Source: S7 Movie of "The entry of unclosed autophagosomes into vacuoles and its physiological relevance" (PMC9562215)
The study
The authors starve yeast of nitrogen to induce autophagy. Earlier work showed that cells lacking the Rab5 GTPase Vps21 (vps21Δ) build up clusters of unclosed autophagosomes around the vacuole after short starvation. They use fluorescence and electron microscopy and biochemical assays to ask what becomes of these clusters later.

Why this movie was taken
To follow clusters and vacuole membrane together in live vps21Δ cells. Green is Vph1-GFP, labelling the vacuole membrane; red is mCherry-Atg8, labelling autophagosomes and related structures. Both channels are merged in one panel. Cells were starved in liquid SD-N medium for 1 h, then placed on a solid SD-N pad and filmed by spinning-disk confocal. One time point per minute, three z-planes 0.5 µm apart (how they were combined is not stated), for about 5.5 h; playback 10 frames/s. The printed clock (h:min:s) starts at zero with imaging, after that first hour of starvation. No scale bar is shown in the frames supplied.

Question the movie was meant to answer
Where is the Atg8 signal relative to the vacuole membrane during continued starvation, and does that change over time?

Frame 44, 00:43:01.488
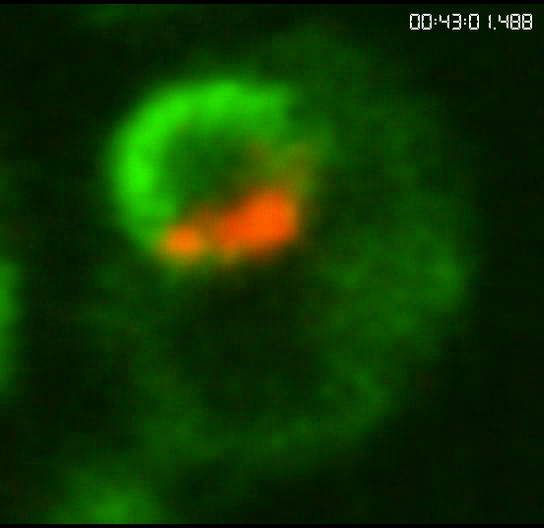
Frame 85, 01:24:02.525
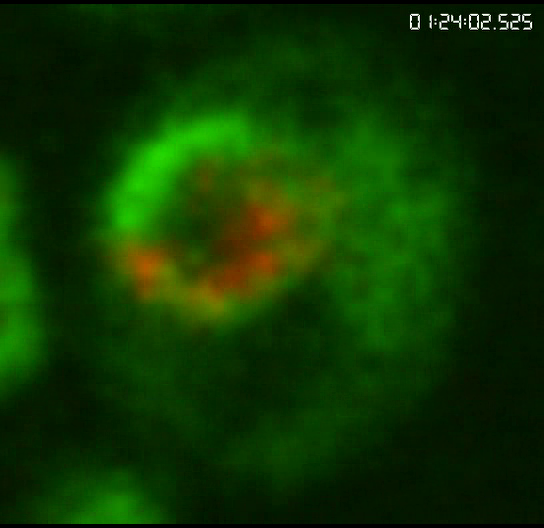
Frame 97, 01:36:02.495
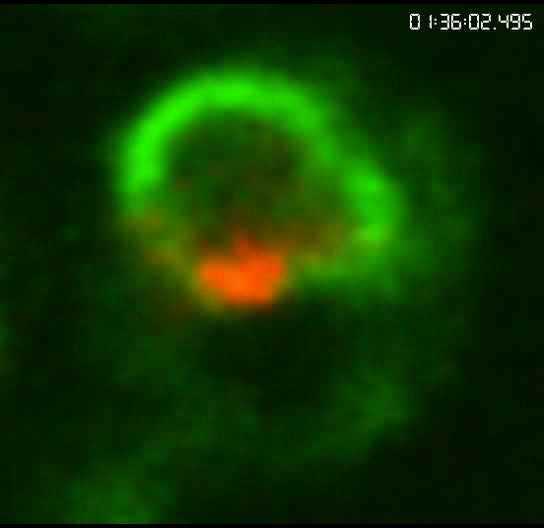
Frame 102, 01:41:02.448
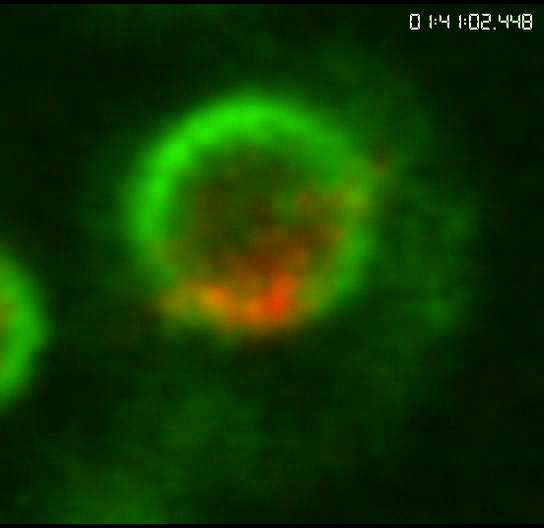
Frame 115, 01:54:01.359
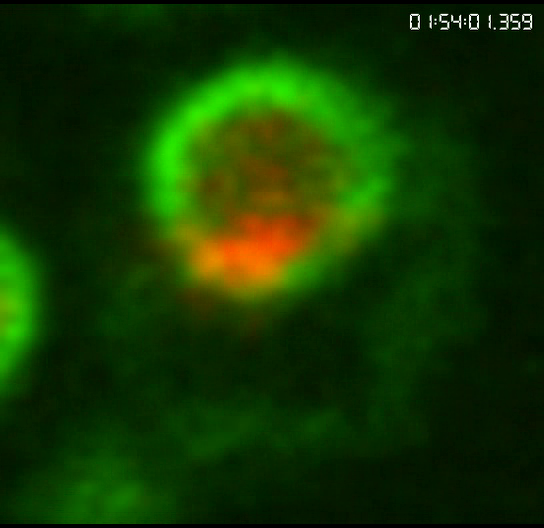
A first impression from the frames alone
The vacuole membrane under the Atg8 cluster stays poor in Vph1 for about an hour, then refills as material starts to enter. Seen: at frames 44, 48, 57, 66, 76, 85, 95 and 97, Vph1 is strong on the free side and weak where the Atg8 cluster sits. By frames 113 and 115 Vph1 runs along the outer side of the cluster, and the ring is even by about frame 217. Established: Vph1-excluding domains and the nucleus-vacuole junction exist in starved yeast, and lipids and proteins normally mix over a vacuole surface within minutes, so a lasting gap needs a barrier or phase separation. Inference: the cluster may create or occupy a specialised docking domain, and this patch, not ordinary vacuole membrane, may be what is consumed or dissolved during entry. That would also explain why no Vph1 is seen around the inner mass. A background without this idea predicts an even ring beneath a docked cluster.

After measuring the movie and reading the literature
Vacuole membrane under one autophagosome cluster lacks Vph1
In the one starved yeast cell filmed, the stretch of vacuole membrane beside a pile of stalled autophagosomes shows little of the membrane protein Vph1 for about an hour and then regains some of it in two steps; the cause was not tested.

The cause of this gap is untested: the movie has one cell and no nuclear, junction or second membrane marker. What is seen is solid for that cell. While the Atg8 cluster is docked, Vph1 forms a bright cap on the far side and a faint ring beneath the cluster, from about frame 42 to 104. Raw Vph1 at the cluster is a median 0.39 of the opposite side (40 frames), rising to 0.67 in frames 109-132 (24 frames). Correcting for display mixing deepens the gap, and the radially summed signal falls too. The gap turns with the cluster (r=0.77).

Refill comes in two steps. A second Vph1 body arrives on the right and appears to merge in frames 95-99; the right side brightens, its best change-point being frame 90. The stretch under the cluster stays at 0.32-0.42 of the top through frame 105, then reaches 0.65 by 108. So a neighbouring addition of Vph1 did not erase the patch for about ten minutes, in one event.

Several measurements pull back. The top dims at 106-107, so focus changed near the refill. The bottom remains at 0.63 in frames 150-190 and becomes nearly even only around 215-235. Lumen Atg8 rises from 24 to 67 over frames 95-105, but reached similar values near frame 62, and its best change-point is 116; whether entry precedes refill is unsettled. The gap is wider than the cluster in only 6 of 14 bins, and its direction does not separate cluster from nucleus. By eye, about 1 of 6 legible cells in Fig 5A shows weak Vph1 at its cluster.

The likeliest explanation, at 40%, is an ordinary one: the cluster occupies a Vph1-poor nucleus-vacuole junction. A dark, nucleus-like region lies beyond it, the paper's EM places clusters there, a later review says so, and Vph1-excluding domains are known in nitrogen-starved yeast. Against it, the dark region stays in place after refill. A domain made by the cluster and a membrane tilted out of the three planes each remain at about 25%. Consumption of the patch during entry has no support.

Fig 5C shows the gap in five panels without comment. The nearest opened paper, PMC5462540, already reports Vph1-excluding domains in starvation. What is left as new is one live example beside a vps21Δ cluster. Nvj1 and a second membrane protein in full z-stacks of many cells would decide it.

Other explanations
1. Cluster makes or recruits a Vph1-excluding docking domain (first reader): about 25%. For: gap moves with the cluster (r=0.77); filling the right side by fusion did not fill the bottom. Against: steady 17-degree offset; wider than the cluster in 6 of 14 bins; most Fig 5A clusters lie on continuous or bright Vph1.
2. Geometry: tilted or indented membrane out of the three planes: about 25%. For: focus wobble, brief dimming of the top at 106-107, lasting asymmetry to frame 190, green under the cluster peaks 8-14 px inside the fitted circle. Against: radial integral falls as well, and the cap recovers sharpness in 93-104 while the gap stays. The integral cannot recover light lost beyond the planes.
3. Raft-like domain independent of nucleus and cluster: about 7%. For: known in nitrogen starvation. Against: there usually several per vacuole, here one patch tracking the cluster.
4. Crosstalk, quenching of GFP by mCherry, display artefact: about 3%. Red bleed would raise green, not lower it; quenching untested.
The claim that this patch is consumed or dissolved during entry has no support here: nothing follows it inward.

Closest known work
Nearest, PMC5462540 (opened): nitrogen-starved wild-type yeast has particle-poor vacuole domains excluding Vph1, one apposed to the nucleus. Left as new: a one-cell live record of a Vph1-poor stretch beside a vps21Δ Atg8 cluster and its two-step refill.
PMC11508585 (opened): says unclosed autophagosomes cluster at the nucleus-vacuole junction in vps21Δ/ESCRT mutants and fusion areas seem restricted; no Vph1 loss found in passages read.
PMC6899017 (opened): Vac8 tethers forming autophagosomes and is enriched at junctions and artificial contacts; enrichment, not Vph1 loss.
PMC10607680 (opened): same markers in vps21Δ and snf7Δ; no gap reported in passages read.
PMC7352367 (opened): cites Dawaliby and Mayer 2010 on a diffusion barrier at the junction; that paper and Toulmay and Prinz 2013 were not opened.
PMC10776997, PMC7349313: search openings only.

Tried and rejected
First circle fit saturated and misplaced; refitted. Frames 30-40 and 76 remained misfitted and were left out of summaries. Blur alone rejected by the radial integral, but out-of-plane loss is not excluded. Vacuole fusion as cause of the whole refill rejected: it fills the right, not the bottom. Gap wider than cluster as evidence for the junction was dropped: only 6 of 14 bins. Entry starting before refill was dropped: lumen red change-point is frame 116. Red display bleed biases the other way.

